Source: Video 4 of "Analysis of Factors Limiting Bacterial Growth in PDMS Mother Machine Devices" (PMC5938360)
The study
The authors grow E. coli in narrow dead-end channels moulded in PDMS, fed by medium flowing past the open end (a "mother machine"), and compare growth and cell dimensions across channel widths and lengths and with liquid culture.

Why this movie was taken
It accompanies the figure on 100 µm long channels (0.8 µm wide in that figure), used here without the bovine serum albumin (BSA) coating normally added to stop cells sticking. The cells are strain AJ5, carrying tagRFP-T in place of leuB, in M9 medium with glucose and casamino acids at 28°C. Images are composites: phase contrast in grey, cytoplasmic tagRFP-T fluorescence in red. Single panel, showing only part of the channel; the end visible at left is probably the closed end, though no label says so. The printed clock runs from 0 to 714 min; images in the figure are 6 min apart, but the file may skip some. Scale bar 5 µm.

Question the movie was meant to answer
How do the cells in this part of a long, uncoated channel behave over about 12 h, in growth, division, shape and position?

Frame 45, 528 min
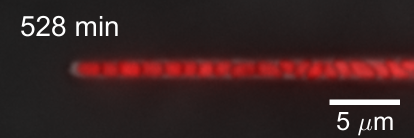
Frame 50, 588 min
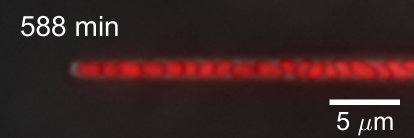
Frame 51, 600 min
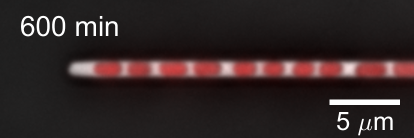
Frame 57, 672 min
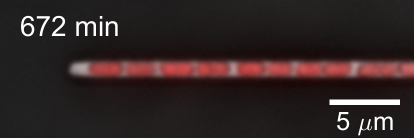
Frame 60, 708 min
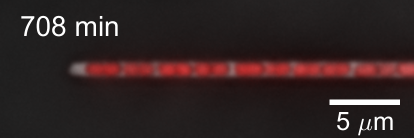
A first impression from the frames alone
At release the file stretches far more along the channel than its narrowing seems able to supply. Frames: if cell order is unchanged, the ninth cell moves from about 12 to about 21 µm from the probable closed end within 12 min, a local stretch of roughly 1.7-fold. Apparent width falls only from about 1.0 to 0.9 µm in the inner file. Inference: that narrowing would supply about 10% extra length if only the width relaxed, or about 20% if the height relaxed equally. Elastic recoil of the PDMS and decompression of the cells therefore look too small. The end cell also moves outward although no cell lies behind it, and gaps open between cells instead of the cells staying in contact. Medium probably entered the dead end past the moving cells, perhaps along channel corners, or cells were drawn out by flow or suction. A pressure transient in the feeding line or a roof that had bulged strongly would also fit.

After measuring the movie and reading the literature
Released bacterial file stretches more than walls narrow
When a jammed file of bacteria in a dead-end channel suddenly lets go, the inner cells spread apart about 1.7-fold, more than the visible narrowing of the channel can supply, so liquid has probably leaked in past the cells, although channel height and liquid flow were never imaged.

Bacteria growing in a long dead-end channel stick to its walls, jam and press outward on the soft rubber. Between frames 50 and 51 the jam lets go. The first reader noticed that the file then spreads more than the narrowing of the channel seems to allow. That observation holds. The proposed cause, liquid entering past the cells, remains untested: it needs channel height and a tracer, and neither was recorded.

Cell order is kept: matching nine cells by brightness gives r = 0.94, against about zero if shifted by one, and the published figure labels the first six in the same order. The closed end stays still. The ninth cell's centre goes from 12.3 to 21.5 µm from it, and its outer edge shifts 1.71-fold; even the end cell moves out 1.4 µm. About 70% of the extra length is empty gap. In 9 of 9 cells the spacing grows by more than width and height relaxing equally would give. With nothing entering, a 1.15 µm high channel would have had to be about 1.6-1.8 µm high beforehand.

Six releases can be seen in four uncoated-channel movies, this one included. Gaps open in 5 of 6 and the end cell leaves the closed end in 4 of 6. Videos 5 and 7 show the same excess. In Video 6 the end cell never leaves, and one release narrows the file by about 10% without any gap.

The most direct hint is Video 5, frames 17-18: cell widths barely change, yet the fourth cell moves out a further 2.6 µm. This occurs in 1 of 6 releases, and there the channel may still have been relaxing, since the void's width fell 3% and its brightness rose. Stretch also correlates with narrowing (r = 0.61, nine cells), so wall recoil contributes.

I still favour liquid entering past outward-sliding cells, at about 65%, because the paper itself treats the space beside cells as open and estimates steady water influx. An unseen roof collapse keeps about 25%. What pulls separated cells outward is unknown; suction, or a feed-pressure change such as another group guarded against, would fit.

The paper shows the gaps in Figure 5 but discusses cell shape only, giving a length gain of 10% in one place and 25% in another. Supplementary Figure 5 shows a coated-channel release, also without discussing gaps. My searches were mostly off-target. This is a modest, unreported detail of device mechanics, not a new biological effect.

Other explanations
1. Collapse of a strongly bulged roof supplies everything, about 25%. For: height unseen; PDMS yeast chambers gain height linearly with growth pressure (PMC11809470); affine displacement and r = 0.61 between stretch and narrowing; possible incomplete relaxation in Video 5 frame 17. Against: needs about 0.45-0.65 µm of height change with only about 0.1-0.2 µm of width change; Video 7 stretches 1.35-fold with width ratios 1.00-1.05.

2. Feed-line pressure change as trigger or driver, about 20%; compatible with fluid entry. For: another group ramped flow because sudden pressure change could expel bacteria (PMC9028424). Against: release clocks differ among movies, but whether these were one run is unknown.

3. Cells lengthening like a compressed elastic rod (the paper's account) as sole cause, under 5%. For: cells do lengthen 10-25%. Against: about 70% of the extra length is gap, and the end cell leaves the closed end.

4. Water entering through PDMS walls, about 3%. Against: the paper infers flux into PDMS.

5. Mis-identified cells, drift or splicing, under 2% here: order r = 0.94 against about 0; end fixed.

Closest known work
Nearest: PMC5938360 (the source, opened): same release; reports cell shape change and adhesion failure, and models open space round cells and water influx. Left as new: the comparison of axial stretch with narrowing, and the end cell's departure.

PMC9028424 (opened passages): flow ramped because sudden pressure change could expel bacteria from growth channels; a precaution, with no jam release or gap analysis.

PMC11809470 (opened passages): growth pressure widens and heightens PDMS chambers holding yeast; bears on the unmeasured height, no single file or release.

Ten searches mostly returned unrelated papers, so absence from print is weakly tested.

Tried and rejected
Gap closure after release (cell-free length 7.6 to 2.6 µm by frame 63, gap positions nearly fixed) was rejected as proof that liquid passes cells, because growing cells take up water.
Continued separation after width relaxation was tried as a general test over six releases: positive in 1, negative in 5.
Video 6, frames 9-10 and 44-45: identity test failed (r = -0.07, -0.16), so no stretch is claimed there.
Red signal was not used as absolute volume, nor phase brightness as height: composites are display-scaled.
Video 8 was rejected as a control: no closed end in view.
Matching release times as a test of a feed pulse was rejected: runs are not identified.

